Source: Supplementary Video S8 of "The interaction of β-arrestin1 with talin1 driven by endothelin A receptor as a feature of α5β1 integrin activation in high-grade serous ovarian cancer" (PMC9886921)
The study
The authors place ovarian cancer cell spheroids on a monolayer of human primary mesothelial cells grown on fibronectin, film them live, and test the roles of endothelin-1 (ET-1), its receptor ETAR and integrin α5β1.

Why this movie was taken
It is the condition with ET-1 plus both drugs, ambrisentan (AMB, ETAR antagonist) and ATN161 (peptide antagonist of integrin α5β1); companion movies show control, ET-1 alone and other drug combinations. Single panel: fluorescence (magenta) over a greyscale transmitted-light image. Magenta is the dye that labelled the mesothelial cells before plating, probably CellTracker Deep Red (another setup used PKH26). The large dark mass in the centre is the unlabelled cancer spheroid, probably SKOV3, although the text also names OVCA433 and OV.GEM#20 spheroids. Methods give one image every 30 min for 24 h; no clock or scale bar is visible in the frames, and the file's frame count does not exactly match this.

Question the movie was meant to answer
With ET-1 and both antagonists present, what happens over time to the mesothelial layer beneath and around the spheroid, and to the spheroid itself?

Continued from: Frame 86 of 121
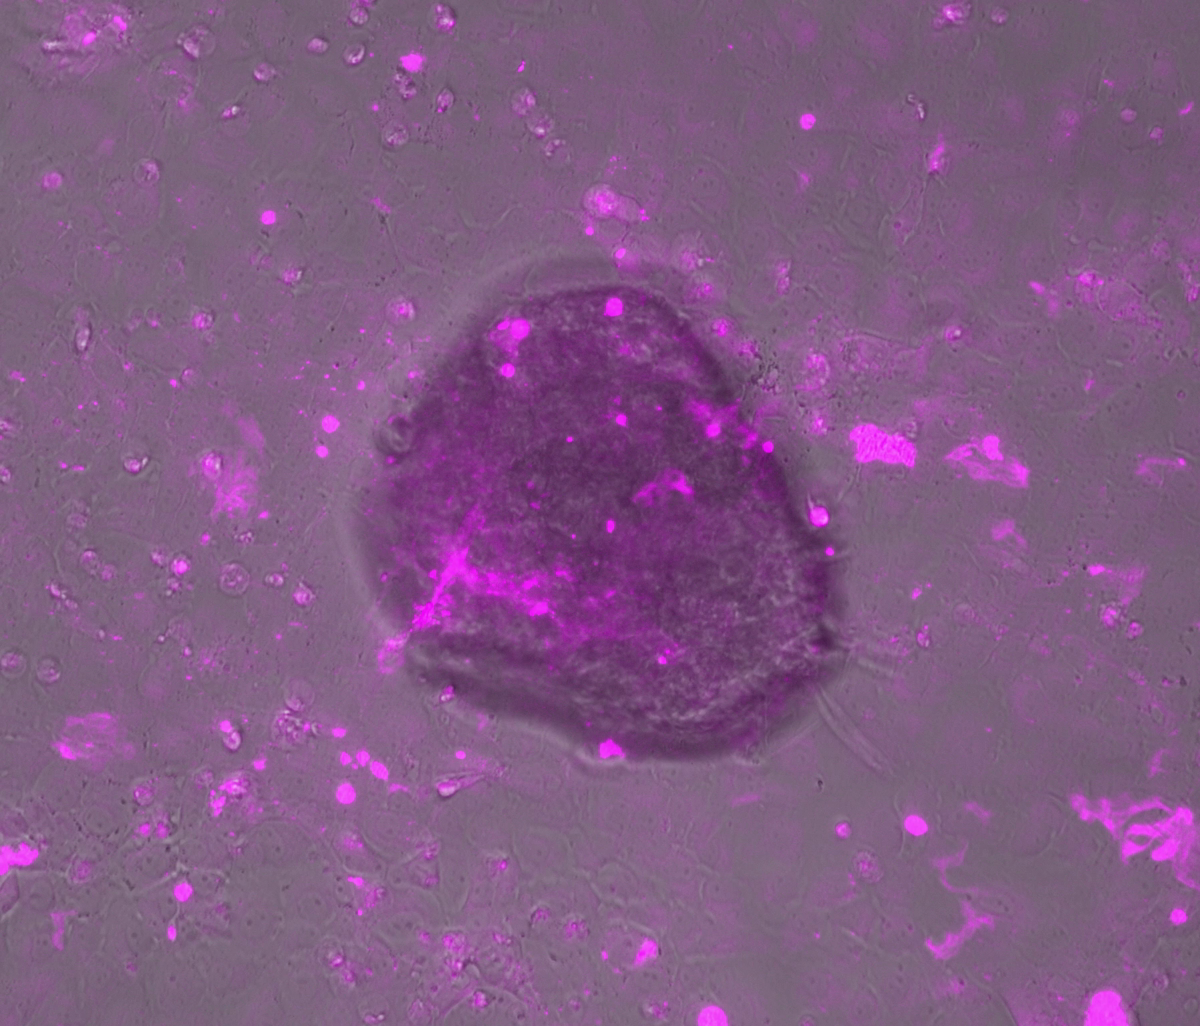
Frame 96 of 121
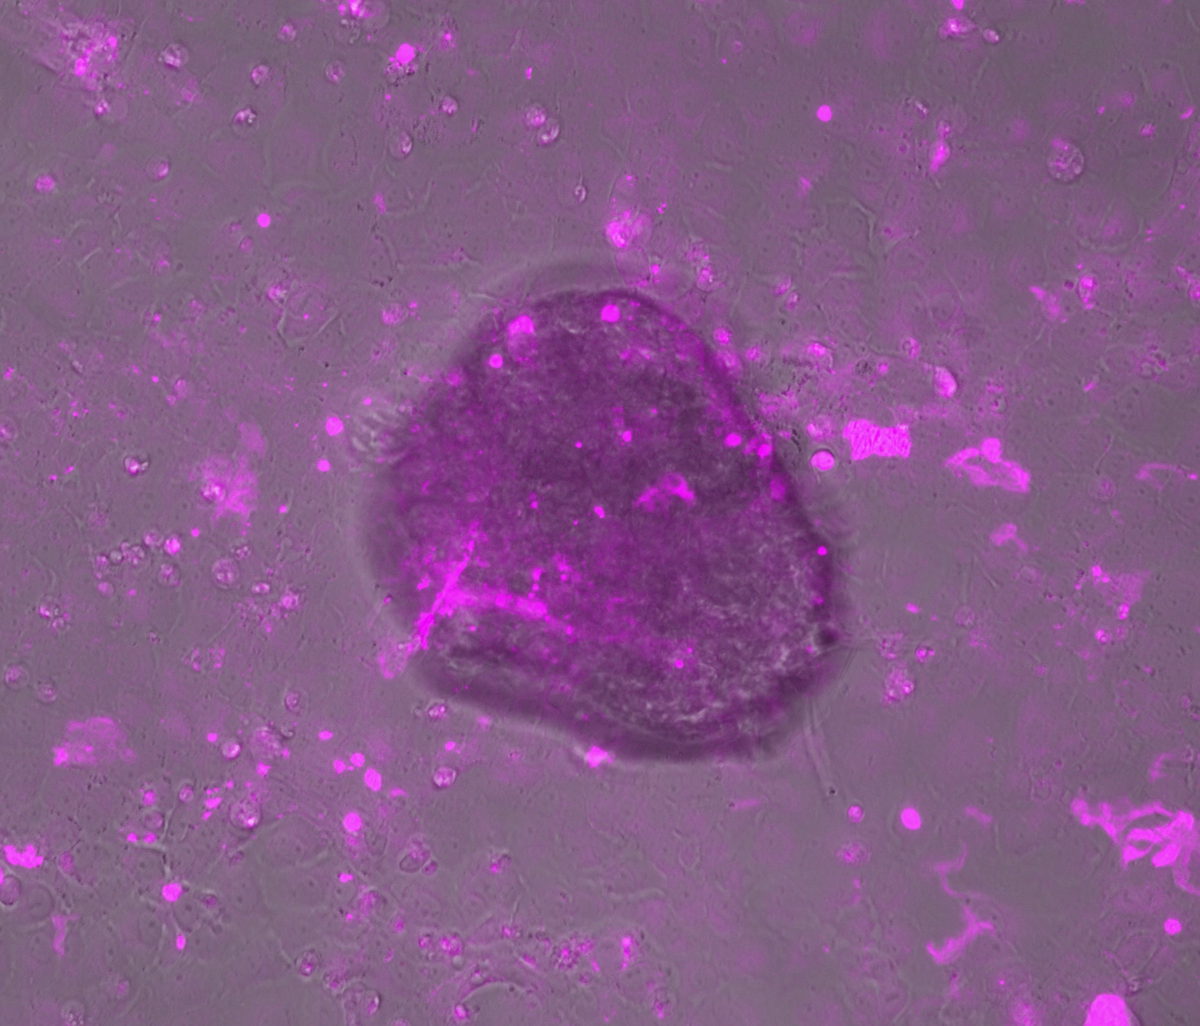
The spheroid stays compact and does not spread, while labelled cells on its surface and in the mesothelial sheet keep rounding, moving and probably dying. The formerly tailed cell has reversed: it moved back away from the strand-bearing tip, lost its tail and now lies just clear of the margin as a smooth round body. It probably let go of a weak contact, so it was not committed to joining the spheroid.

On the far flank, the small lobe has become a grainy cluster of vesicles protruding from the edge, which looks like a blebbing, perhaps dying cell being shed rather than a protrusion. The strands at the tip have swung to a steeper angle and fewer are visible, so they behave as loose, flexible tethers.

Within the footprint, the branched labelled streak has narrowed into two straighter arms, consistent with mesothelial cells stretched or aligned locally. The spindle cell below the spheroid has rounded up, and a pale-blebbed cell above it has collapsed to grainy material. Dye still reaches the spheroid all round, without a cleared hole.

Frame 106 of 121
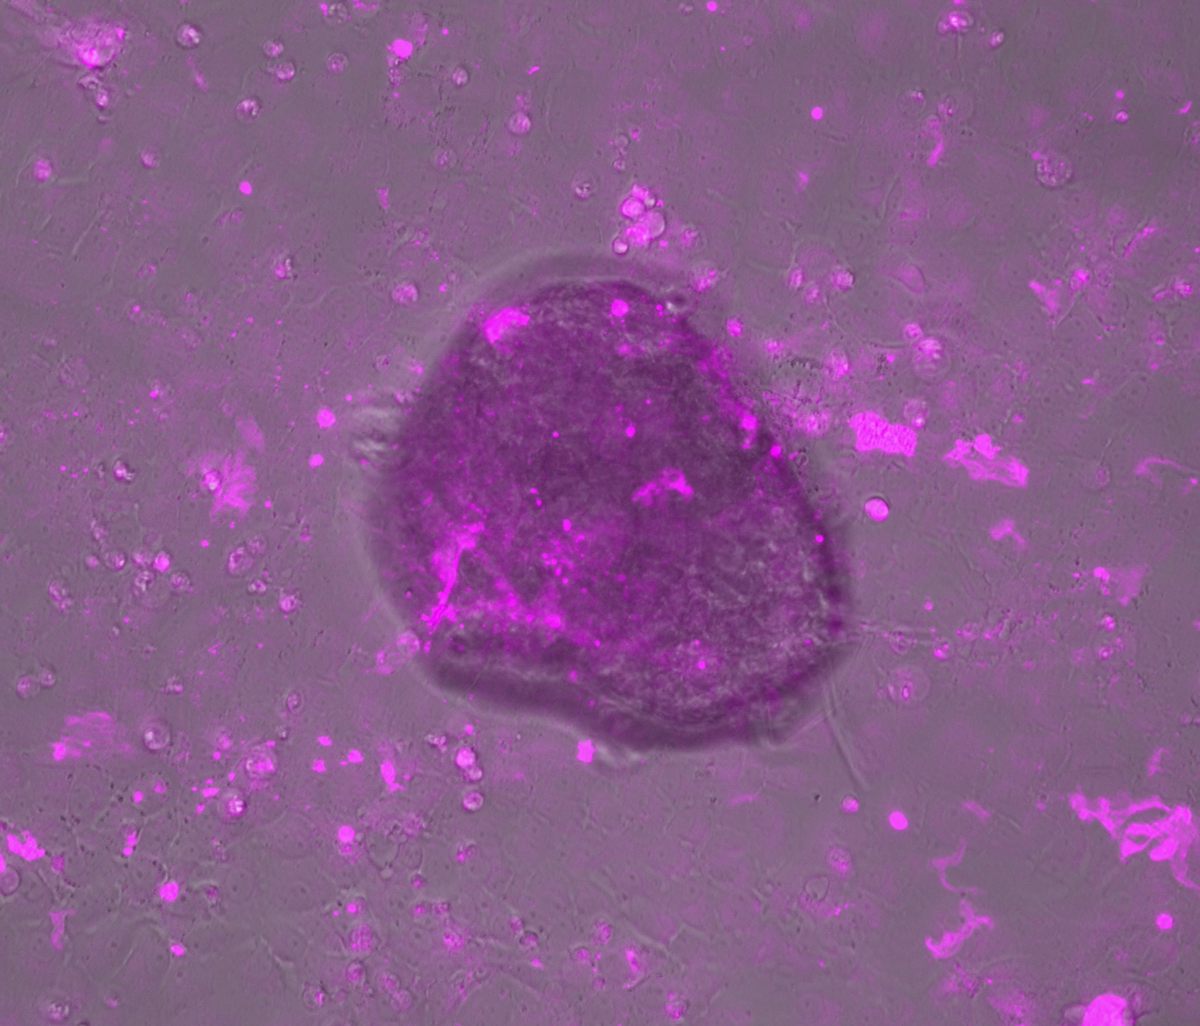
The spheroid still holds together as one mass, while contacts at its surface form and fail. The smooth round cell just off its margin has moved well clear and toward the tip side, supporting weak contact that has now been lost. Two labelled bodies near the upper rim have converged into one elongated body, consistent with cells rearranging or clumping. The spheroid's tip-side flank has edged outward only slightly, without a flattened skirt. Strands now fan out in two directions from the tip, so the apparent loss in the last note was probably a change of angle or focus; some tethering may survive both antagonists.

In the footprint, one arm of the labelled streak has broken into diffuse patches while the other persists, suggesting that stretched mesothelial cells are retracting or fragmenting. Above the spheroid, a grainy labelled cell rounded up, then became a cluster of smooth blebs, probably dying. Mesothelial dye still meets the margin, with no cleared ring.

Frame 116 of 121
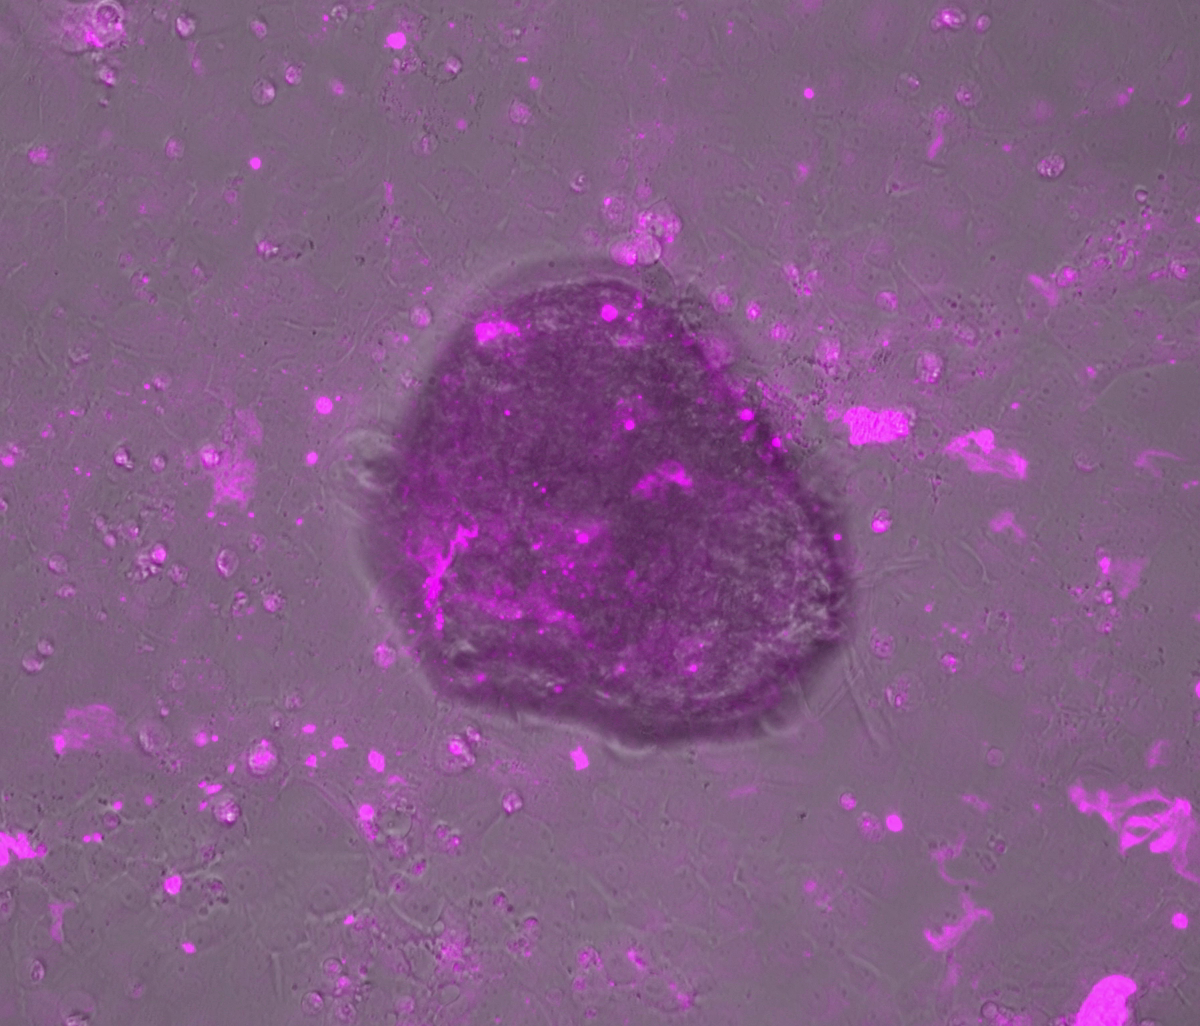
The spheroid is almost static in outline, still compact and without a broad flattened skirt, while death continues among the loose labelled cells around it. The smooth round cell that had moved clear of the margin kept its form at first, then became grainy around a small bright remnant. It probably died after losing its attachment, though death itself may have caused the detachment. Above the spheroid, the blebbed cluster has shifted to the upper margin and now mixes pale, swollen blebs with grainy material, consistent with late membrane failure.

On the strand-bearing side, the upper flank has drawn in slightly. The granular material outside it, present for many frames, now fills the space out to the large labelled patch, about a fifth of the spheroid's diameter. It mixes dark unlabelled grains with labelled specks, so shed fragments are likely, but a thin fringe of spreading cancer cells cannot be excluded. The far-flank cluster has become a smoother, pale lobe, more like a swelling cell than an invading protrusion.

Within the footprint, the surviving arm of the labelled streak has become kinked and beaded, suggesting retraction or fragmentation. Elongated cell outlines are clearer in the surrounding sheet, partly through focus, and mesothelial dye still meets the spheroid with no cleared ring. Some strands remain, so residual tethering is still possible.

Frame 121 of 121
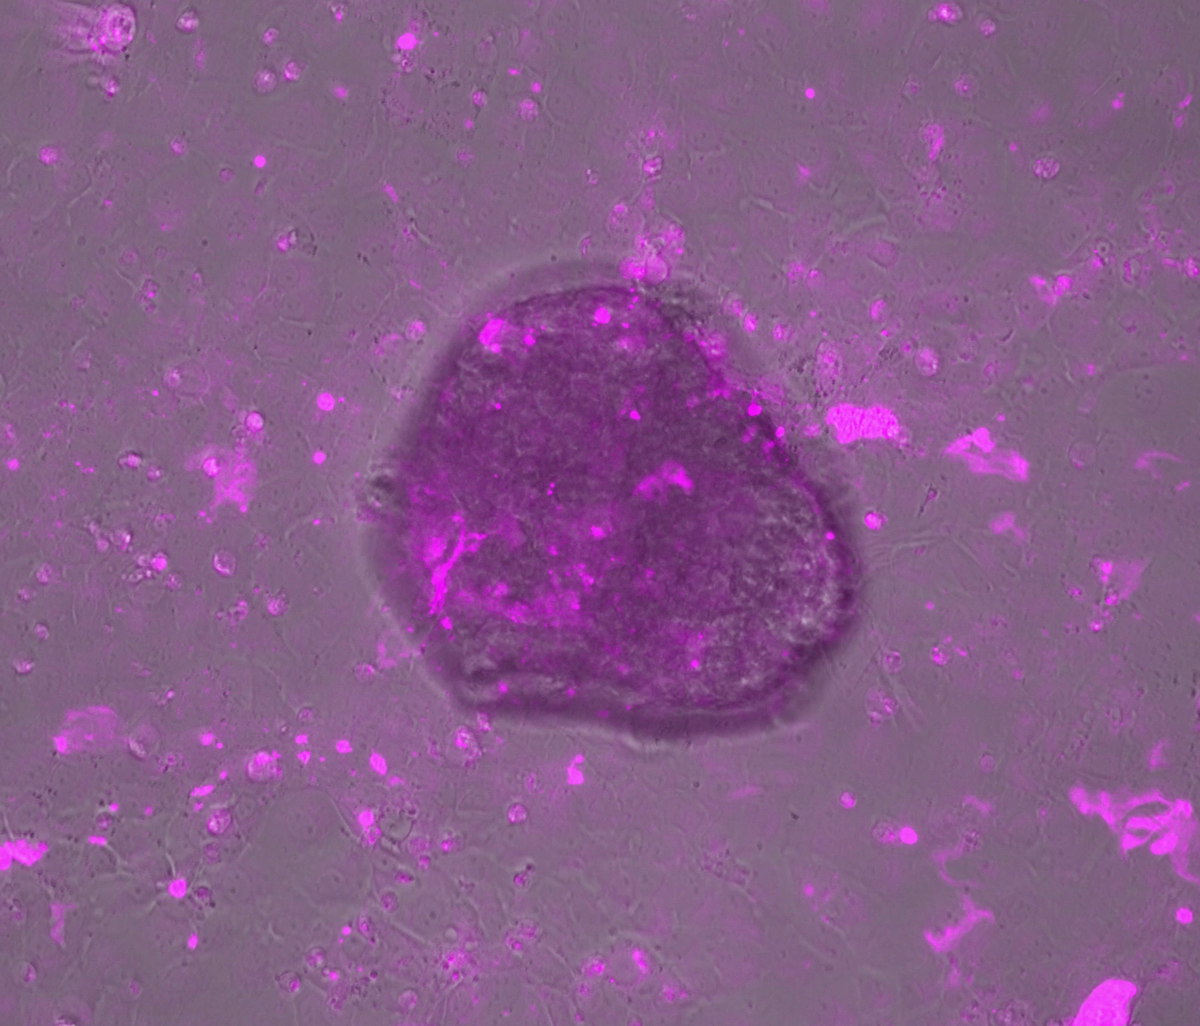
The spheroid ends the recording still compact and largely unspread, its outline still being adjusted by small contractions. Its lower margin has drawn in and straightened, while the tip bulges slightly outward beyond a shallow dent in the upper flank. Tension and cell rearrangement probably drive this, since no broad flattened skirt follows and large labelled patches in the sheet stayed almost fixed. The granular material outside the upper flank persists; it may be debris or a few thin unlabelled cells. The pale lobe on the far flank has collapsed to a small dark clump, so a dying or shed cell is more likely than a protrusion.

The elongated body near the upper rim now appears as two, weakening the earlier clumping reading. The labelled streak in the footprint persists with a side branch, so its fragmentation was not complete. Outside, the dying cell near the tip has condensed to a bright remnant.

Mesothelial dye still meets the spheroid, with no cleared ring. The formerly dye-poor centre now nearly matches its surroundings, so the local opening suspected earlier is no longer detectable; labelled cells may have refilled it, although labelled cells within the mass could mask a gap. Weakened traction under both antagonists would fit, but one movie cannot show that they caused it.

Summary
Ovarian cancer spheroids usually clear mesothelium by gripping fibronectin through α5β1 and pulling with actomyosin, and ET-1 acting through ETAR is thought to promote this. Here ET-1 was present with both routes targeted. The file holds only 24 different images, each shown for five frames (the first for ten). They span about 12 h at the stated 30 min, or 24 h if taken hourly; the control file has about twice as many, so times should be compared with care.

The spheroid stayed one cohesive mass. Its corner rounded by frame 11 and it became roughly triangular by frame 26. A frayed flank bulge (frames 31–46) was withdrawn by frame 56. Its footprint shrank by 12–14%, mostly by frame 56, and the whole mass crept about 7% of its diameter toward the upper flank and tip side. Cohesion and cortical tension probably outweighed traction, although strands at the tip suggest some tethering.

Beneath its centre, a dye-poor patch appeared at frame 16, grew from about 1% of the footprint (frame 21) to just under 5% (frames 46–61), then lost contrast and was undetectable by frame 121. Outside the upper flank, unlabelled dark grains accumulated from about frame 71.

Labelled mesothelial cells rounded, blebbed and became grainy from frame 11 onward, probably dying or detaching, across the whole field. The sheet's diffuse dye fell by about a quarter to a third, mostly between frames 41 and 61, then levelled off; the loss was not centred on the spheroid.

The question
With ET-1 and both antagonists, the mesothelial layer around the spheroid was not visibly pushed back: dye beside the margin was never lower than farther out. The spheroid formed no broad invading skirt and its footprint ended smaller. Beneath it, a small local opening probably formed and then closed, rather than spreading into a cleared area.

The movie answers the question partly. It is clear about the spheroid's outline and the surrounding sheet. It is less clear underneath: transmitted light was not reduced at the dye-poor patch, so thick tissue does not explain it, but labelled cells inside the mass could mimic or hide a gap. In the control movie, a dye-poor area beneath the spheroid kept enlarging with a labelled rim. In the ET-1-alone movie, a fringe of unlabelled cells spread beyond the edge by frame 81 and surrounded much of the spheroid by frame 121. The doubly treated spheroid shows much less of either, consistent with reduced clearance, but one spheroid per condition cannot prove that the antagonists caused it.

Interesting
1. Strands beside the tip bend, splay and change in number, yet some remain at frame 121. They may be matrix or retraction fibres that keep contact without α5β1. I am confident they persist but unsure of their identity. Staining for fibronectin and F-actin, then laser cutting, would test whether they bear tension.

2. The central patch opens and fades while labelled cells around it remodel into a branched streak by frame 86. An arch-shaped labelled cell beside the patch stayed fixed as the spheroid moved, so it probably lies in the sheet, whereas bodies at the upper rim moved with the mass. Some mesothelial cells may therefore retract beneath the spheroid while others are carried on it. Confidence is moderate for the opening and low for its refilling. Confocal stacks with a differently labelled spheroid would separate these possibilities.

3. The upper flank gathers dark grains over about a fifth of the spheroid's diameter. They may be debris from dying cells or thin cancer cells that still escape both antagonists. Confidence is high that they accumulate and low about what they are. A cancer-cell label with a death dye would decide.

4. The sheet shows scattered blebbing cells, fading dye and, later, clearer elongated outlines. Rounded bodies and dimming also occur in the control, so neither is specific to this treatment. ET-1 acts on mesothelial cells through both ETAR and ETBR and drives a mesenchymal transition, but the loss of junction proteins was reported at 48–72 h [PMC8672058], later than this movie. Death is likely; a shape change is tentative because focus shifted. Death dyes, calretinin and vimentin staining, and spheroid-free drug controls would test this.

